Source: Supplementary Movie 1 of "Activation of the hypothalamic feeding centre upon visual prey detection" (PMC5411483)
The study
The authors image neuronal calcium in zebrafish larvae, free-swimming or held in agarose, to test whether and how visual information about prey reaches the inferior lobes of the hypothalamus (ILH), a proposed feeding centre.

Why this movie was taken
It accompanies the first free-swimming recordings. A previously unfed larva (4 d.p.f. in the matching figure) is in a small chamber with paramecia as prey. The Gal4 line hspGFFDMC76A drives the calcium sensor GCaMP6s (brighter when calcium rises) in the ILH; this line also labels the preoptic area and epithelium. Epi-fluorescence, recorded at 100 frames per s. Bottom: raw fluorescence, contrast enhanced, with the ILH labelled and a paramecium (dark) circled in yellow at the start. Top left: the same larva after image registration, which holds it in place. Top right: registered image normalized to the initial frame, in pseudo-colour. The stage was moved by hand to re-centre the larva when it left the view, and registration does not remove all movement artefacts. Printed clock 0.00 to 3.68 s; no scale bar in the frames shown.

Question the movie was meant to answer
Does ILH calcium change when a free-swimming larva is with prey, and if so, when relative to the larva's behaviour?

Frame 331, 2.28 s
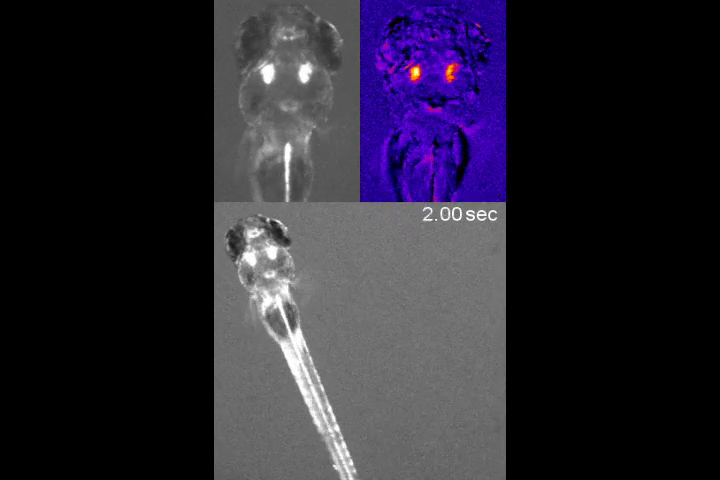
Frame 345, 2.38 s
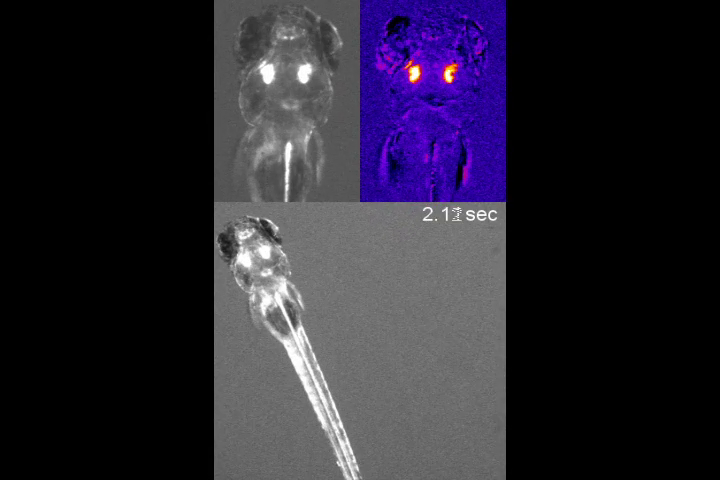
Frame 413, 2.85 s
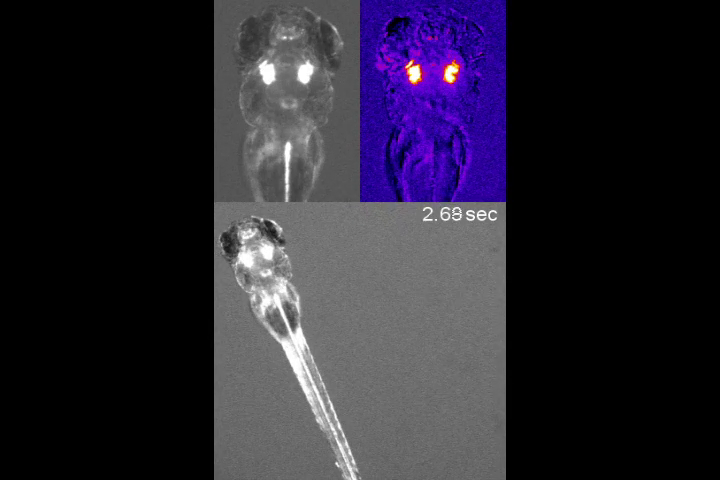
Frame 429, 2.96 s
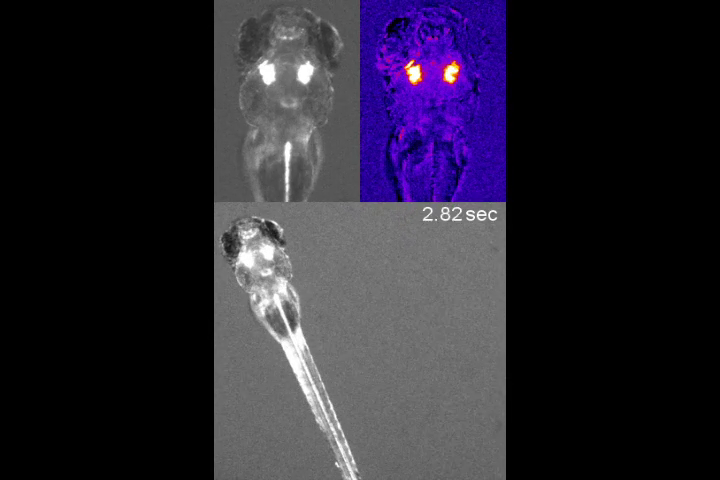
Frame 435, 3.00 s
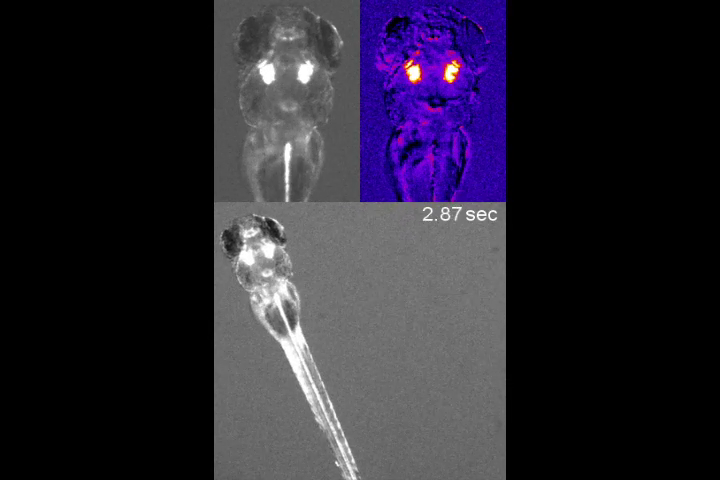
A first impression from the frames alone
Inferior lobe calcium rises most steeply after the lunge and stays near its peak for about a second. Seen: both lobes go from about 45-55% above the start at clock 2.00 s to about 65-70% by 2.10 s, are near plateau by 2.4-2.5 s and hold to about 3.2 s. The trunk is straight and most head and trunk misalignment has faded. No paramecium can be identified near the head. Known: GCaMP6s lags firing, and in other larvae these neurons respond more strongly when prey is eaten. Inference: a plateau this flat probably needs continued firing, from a lasting feeding state or from mouth or taste input, so the largest signal may not be prey vision. Capture is not resolved, and the lobe centres saturate the display.

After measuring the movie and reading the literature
Fish feeding centre lights up most after capture
In a baby zebrafish catching prey, calcium in the brain's feeding centre is highest for about a second just after the catch, which the paper's own figure plots and its discussion already links to tasting, chewing or swallowing.

A larva stalks a paramecium, lunges at about 1.95 s and rests. The first reader saw the inferior lobes of the hypothalamus brighten most steeply after the lunge and stay bright for about a second.

One control went against the movie as evidence. A medial bright spot that should not respond falls to three quarters of its start during the hunt and recovers at 2.0-2.2 s, exactly when the lobes rise. Tilt or focus therefore adds to the steepness, and dividing by the spot nearly removes the step from the movie's unclipped pixels. The trunk stripe is level but partly clipped. The authors' plot of this recording nevertheless rises about 1.8-fold in that interval, more than the spot's 1.33-fold, to a peak near four times the start, and stays within a tenth of it for about a second. The first reader's 65-70% reflects a saturated display. The rise is real, but its exact steepness in this movie is less secure than stated.

It is not new. Fig. 1c shows it, with capture marked at its foot. The text gives means of 1.7 before the strike and 3.46 after capture. In Supplementary Fig. 2 all 4 captures are high, and the steep rise is visible in 3. Of about 16 aborted hunts with later data, one exceeds about 2.2, though about 7 are cut short. EGFP controls average near 1. The Discussion proposes taste, chewing or swallowing and calls the activity sustained. Wee et al. adopt that reading and show that swallowable prey activates the region more than prey that is only hunted. Cong et al. describe signals in groups including hypothalamus lasting about a second after the final attempt.

What is left is whether the plateau needs continued firing. For this larva it does not have to. With a decay of 3.5-4 s, a drive of 0.05 s and one fading over 0.3 s fit equally; with 1.6 s the fit is worse and the fading drive lasts about 0.6 s. The authors' moving-spot response suggests about 3.5 s, one aborted hunt about half that. Against a short burst, 2 of 4 captures stay high or rise for about three seconds. Against a capture-specific shape, one aborted hunt also rises steeply and stays flat for over a second, at about half the height.

Seen: a high lobe signal after capture. Untested: its cause, since there are no missed strikes, virtual prey or jaw view. I put oral or swallowing input at about 60%. The result is already published and explained in the same way, so interest is low.

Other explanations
1. Tilt, focus or registration: contributes. The spot's recovery could account for up to about a 1.33-fold change at 2.0-2.2 s, not for a fourfold peak. As the whole cause about 4%; as part of the steepness about 60%. Against: EGFP averages near 1.
2. Display clipping: flattens the movie's plateau (near certain), but Fig. 1c still has a broad peak.
3. Short burst (up to about 0.3-0.6 s drive) with slow GCaMP6s: about 50% as full account of this plateau; against, the 2 of 4 captures held about 3 s.
4. Visual looming at the last moment: means 1.7 just before strike and 3.46 after capture speak against it, but aborted hunts lack the final approach. About 20%.
5. Strike effort or motor command: no missed strikes to compare. About 15%.
Rivals 4 and 5 concern the input; 1-3 concern shape.

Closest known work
PMC5411483 (source, opened): same recording, observation and interpretation; nothing of the finding is left as new except the kinetic caveat.
PMC6799978 (Wee 2019, opened in passages): cites this result and infers a fast taste, tactile or swallowing cue; ingestible paramecia activate lateral hypothalamus more than artemia, which are hunted but not swallowed. Differs: pERK in fixed, food-deprived larvae for the ingestion test.
PMC5644961 (Cong 2017, opened in passages): one freely swimming 11 dpf larva; groups in hypothalamus, midbrain and hindbrain keep rising after the last attempt and persist about 1 s, tectal group declines. Differs: whole-brain single example, not this line.
PMC7561350 (opened in passages): no post-capture hypothalamic rise in those passages.

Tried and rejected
Movie F/F0 for amplitude: clipped. Trunk stripe as control: partly clipped. Division by the medial spot: too crude to serve as a correction (other tissue and depth), but reported because it goes against the movie-only timing. First kinetic fit: decay was free and a parameter hit its bound in several fits; replaced by fixed-decay fits. Movie 2: my boxes barely showed the visible response and the inset extraction failed, so not used; no readable time labels. Movie 9 viewed only; Movie 3 opened, not measured. Primary GCaMP6 paper not available.

